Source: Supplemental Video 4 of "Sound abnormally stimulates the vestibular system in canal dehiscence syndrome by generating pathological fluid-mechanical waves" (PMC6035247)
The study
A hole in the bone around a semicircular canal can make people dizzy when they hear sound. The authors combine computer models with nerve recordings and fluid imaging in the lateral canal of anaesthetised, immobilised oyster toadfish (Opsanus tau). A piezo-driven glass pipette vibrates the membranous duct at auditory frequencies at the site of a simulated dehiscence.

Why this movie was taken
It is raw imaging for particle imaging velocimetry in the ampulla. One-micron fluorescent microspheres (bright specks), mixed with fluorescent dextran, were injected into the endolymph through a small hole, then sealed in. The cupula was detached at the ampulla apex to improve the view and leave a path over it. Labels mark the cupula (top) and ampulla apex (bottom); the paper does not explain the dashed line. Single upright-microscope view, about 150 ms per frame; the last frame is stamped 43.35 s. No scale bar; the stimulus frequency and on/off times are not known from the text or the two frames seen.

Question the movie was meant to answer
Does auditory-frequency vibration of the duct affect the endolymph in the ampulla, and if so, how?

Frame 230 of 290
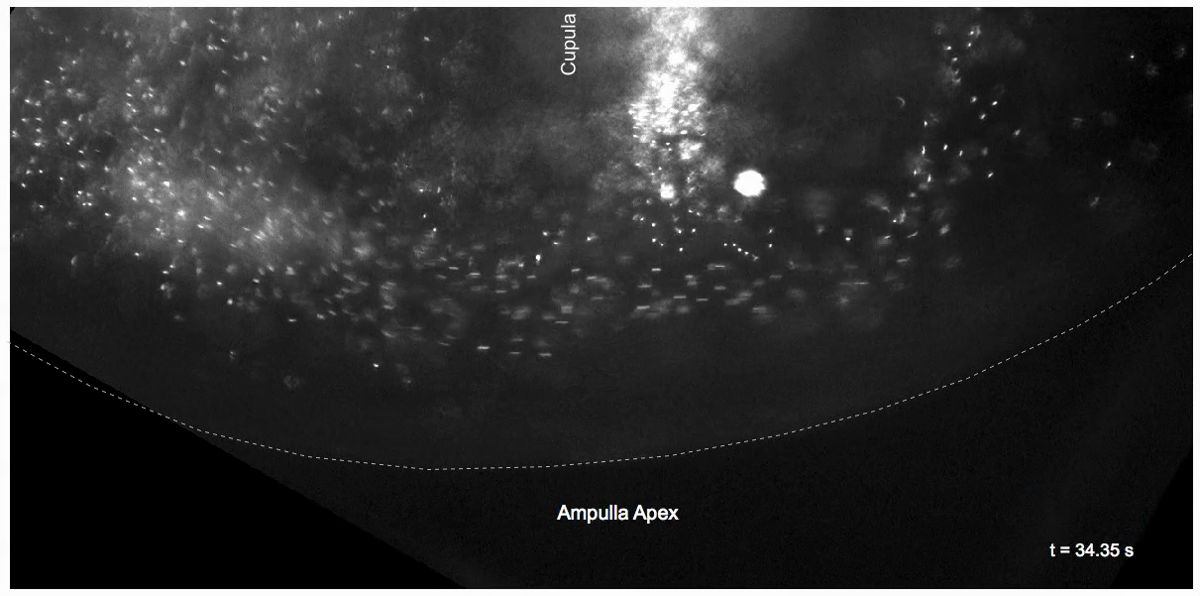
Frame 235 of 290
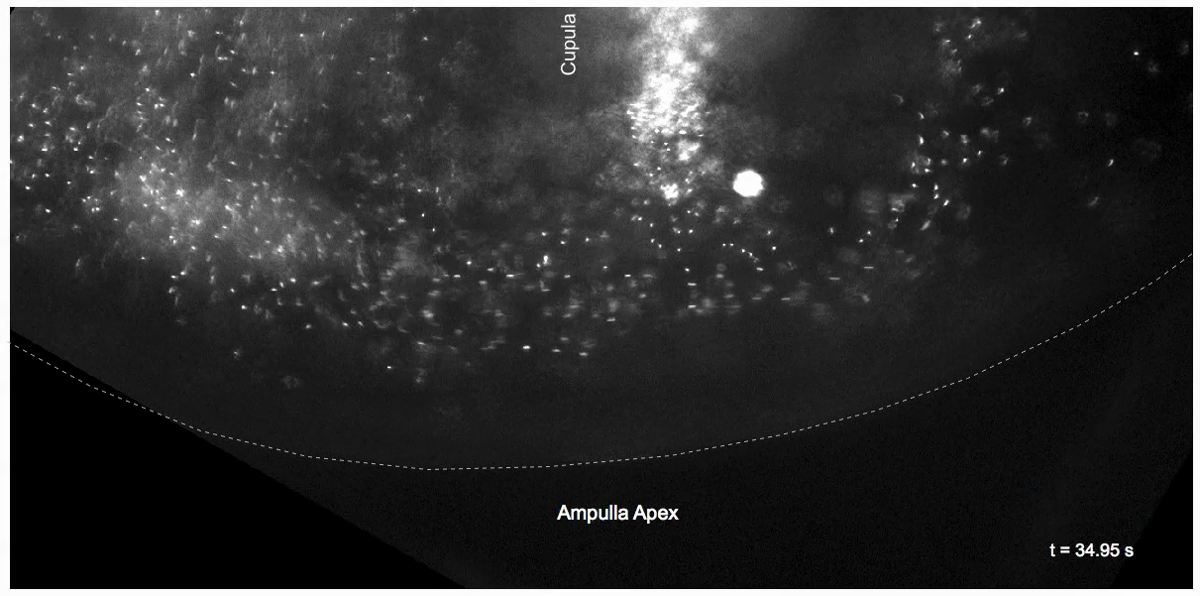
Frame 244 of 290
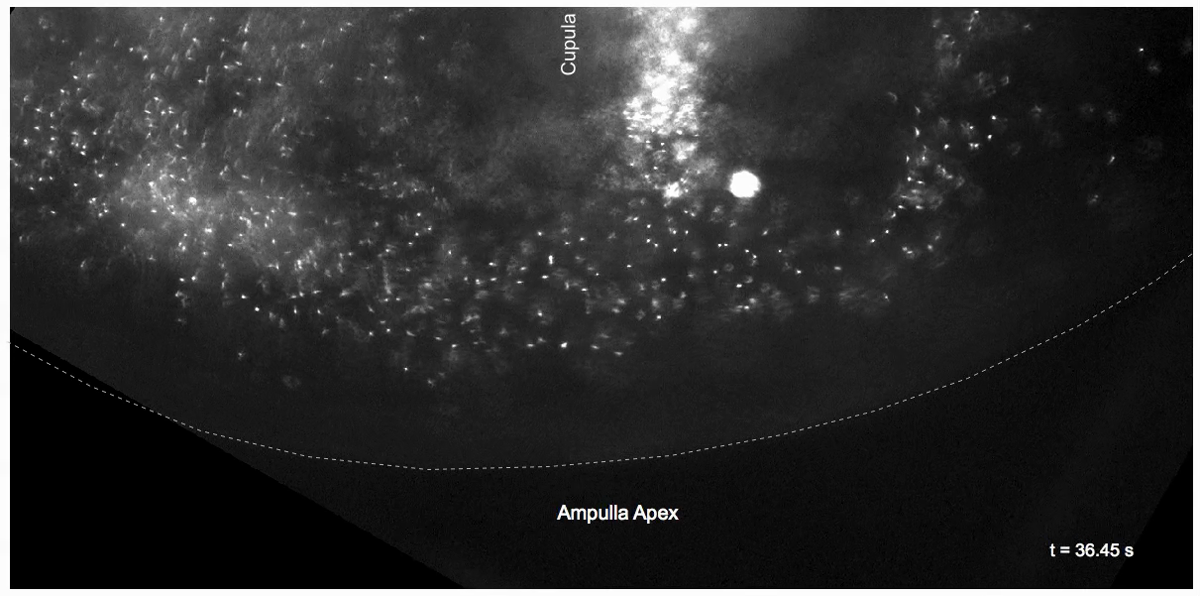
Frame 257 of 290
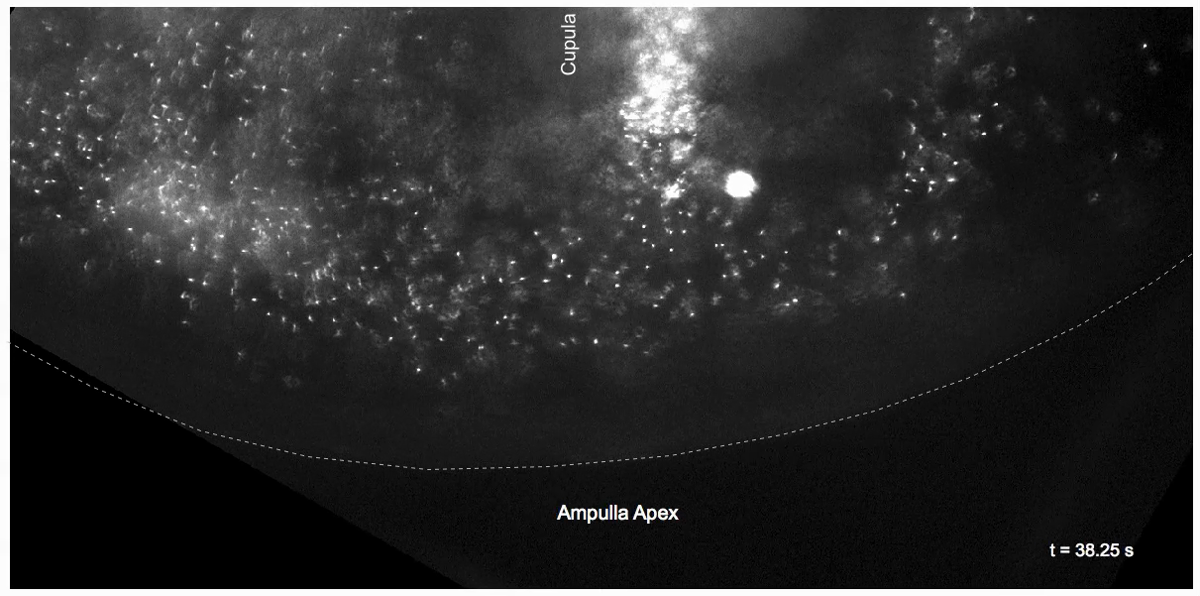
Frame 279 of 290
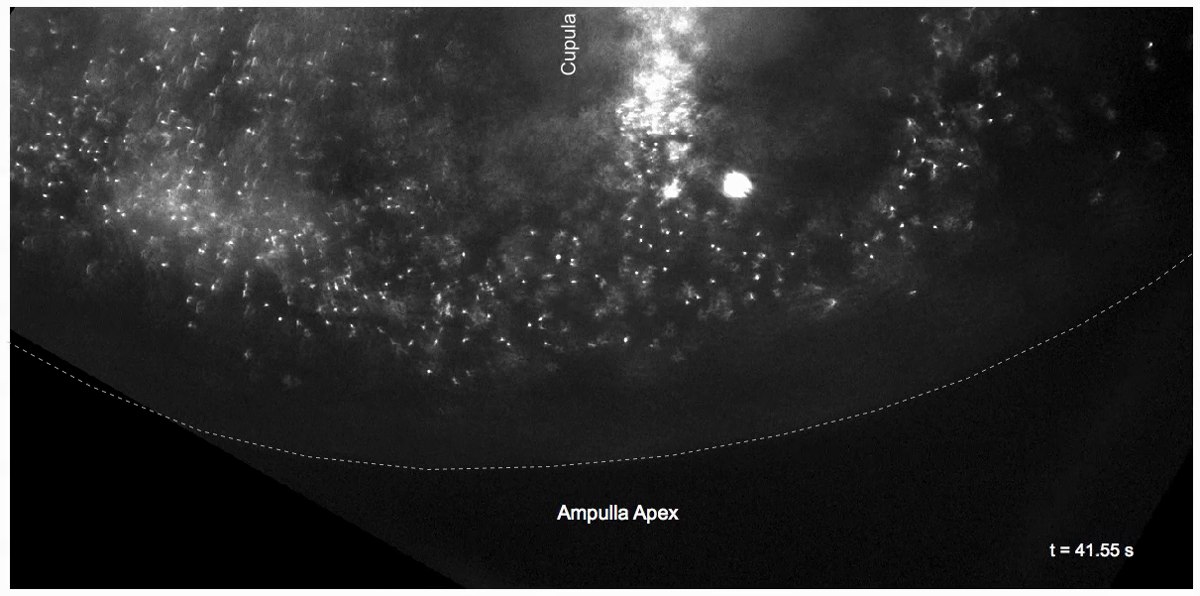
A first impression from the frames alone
After switch-off, cupula and gap fluid move in opposite directions, so the recoiling cupula may itself pump the lingering current. Seen: the large bright cluster and cupular core creep back toward the bead-rich side. A bead near the apical edge of the stream keeps moving forward in shrinking steps. A bright bead closer to the cupula slows and is effectively stationary in the last sheets. The remnant therefore lies away from the cupula, with a near-zero-velocity layer between. Estimated by eye, fluid and recoil speeds fall together, the fluid staying several times faster. Inference: if the canal's long thin limb resists flow, a returning cupula acts as a slow piston and forces its displaced volume forward through the bypass. That could explain much of the tail without a leak or stored wall pressure. Earlier notes judged recoil too small, but a large cupular area feeding a narrow gap could amplify it. Fluid direction after the sound would then not show the direction of the restoring force.

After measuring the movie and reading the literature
Recoiling cupula may push fluid forward through gap
After the vibration stopped in the one recording available, the loosened cupula of a toadfish balance canal drifted back while fluid beneath it kept flowing the other way for at least eight seconds; the returning cupula may be squeezing that fluid through the gap, but this was not tested directly.

The test that would settle the cause cannot be run here: this is a single-plane movie with one switch-off, no view of the thin canal limb, and no frame in which the cupula has come to rest. What follows is one event in one preparation.

What is seen is clear. When the 800 Hz drive ends, cupula and fluid move in opposite directions. Within a few frames the cupular core turns from +0.33 to about -0.6 px per frame, and it creeps back 12.8 px by the end. The jet beneath falls from 11.6 to 4.9 within ten frames and is still +0.7 at frame 287. In the printed track list 61 of 61 gap tracks went forward; of ten tracks followed through all the remaining frames near the cupula's edge, seven went back and three, at the boundary, slightly forward. Velocity changes sign about 245-255 px down. The first reader's observation is right.

Why would fluid run forward past a wall moving backward? Drag would pull it the other way and inertia should die in milliseconds, so pressure must push it. A stretched cupula springing back has the right sign. Jet and recoil fall together, with a ratio of roughly 8-13 by the core and 11-19 by beads. To supply the in-plane flux the cupula would have to be about half a millimetre tall, plausible beside the reported ampulla radius of 697 um.

Several measurements do not favour this reading. Only 16-21% of gap flux is matched by cupula in view. Far-left fluid still drifts forward, and by the end its ratio to the jet equals that during sound, as real loop flow fed by a discharging duct wall would give. Jet and recoil fluctuations show no usable link, and their fitted time constants differ. At 755 Hz, source on, cupula and fluid move backward together. A spring with its original rest position fails; a rest shifted about 8 px fits, in line with the incomplete relaxation reported for detached cupulae.

The paper plots flow only during stimulation and infers cupular recovery from nerves. Its other movies are simulations. Bypass over a detached cupula is known. The opposed flow after the drive stops was not found in what I could read, but Rabbitt 2009, the closest primary paper, was closed.

Verdict: observation confirmed, 1 of 1 event; piston cause about even, with duct discharge its main rival. The safe lesson is a caution: gap flow after sound need not show net flow round the canal.

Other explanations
(a) Stored duct-wall or pressure discharge driving true loop flow while the cupula relaxes alongside. About 33%. For: far-left flow persists forward with nearly the same jet ratio at the end; in the 790 Hz model movie pressure is still raised after the stimulus label is gone, though that is a human model with an attached cupula. It predicts a steady ratio too, if one decay mode dominates, so the ratio does not separate it from the piston.
(b) Residual bulk flow, leak or baseline drift. About 12% as main driver. A single-exponential jet fit returns an offset of 0.8 px/frame against about 0.17 before stimulus (few beads), so part of the late tail may be this.
(c) Recoil always opposes gap flow. Rejected. At 755 Hz (frames 131-140) the cupula recoils at about -0.12 and gap fluid moves BACKWARD at -0.9 (tracks -0.72 over frames 126-146). The source was on, so this neither supports nor excludes the piston after switch-off.
(d) Elastic drive with the original rest position. Rejected. The relation fitted during stimulation predicts 5.5 at frame 250 and 4.7 at 270; 2.3 and 1.2 were seen. A rest shifted to about 8 px fits, suggesting creep or incomplete return (inference).
(e) Focus, drift or tracking artefact. Under 5%.

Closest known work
Nearest opened: PMC6520623, Semicircular canal biomechanics in health and disease (passages). Endolymph flows over a detached toadfish cupula instead of deflecting it; the detached cupula jerks, then keeps an offset that does not fully relax; relaxation is extremely rapid compared with an attached one. Same: bypass and incomplete return. Left as new: measured gap fluid moving opposite to the recoiling cupula after the drive stops.
PMC6035247 (opened): same movie, flow during sound only.
PMC7477384 (opened, passages): slow return after sound follows cupular mechanics; no bypass recoil.
PMC3118606 (opened): ampulla dimensions only.
PMC8212934 (opened, only a reference-list passage): source of the 2009 citation.
PMC2774407, Rabbitt 2009, normal and detached cupula: NOT open; the likeliest place for a closer match, unchecked.
PMC10294846 and PMC10288865: seen in search only.

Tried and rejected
- Detrended correlation of jet and recoil fluctuations (r=0.58): circular shifts gave -0.49 to 0.81, so no evidence.
- Comparing time constants: 27.6 frames for position (rest 7.4 px), 12.8 (with offset) or 20.7 (no offset) for the jet; depends on the offset, and the unequal values do not favour a single shared decay.
- Demanding zero net flux at the far left: the view is smaller than the ampulla, so return flow could lie above it. The forward flow seen there still counts against the piston until that is checked.
- The 755 Hz reversal as a clean test of recoil pumping: the source was still on.
- A far-right registration patch, discarded: sparse, with jumps such as 29 px.

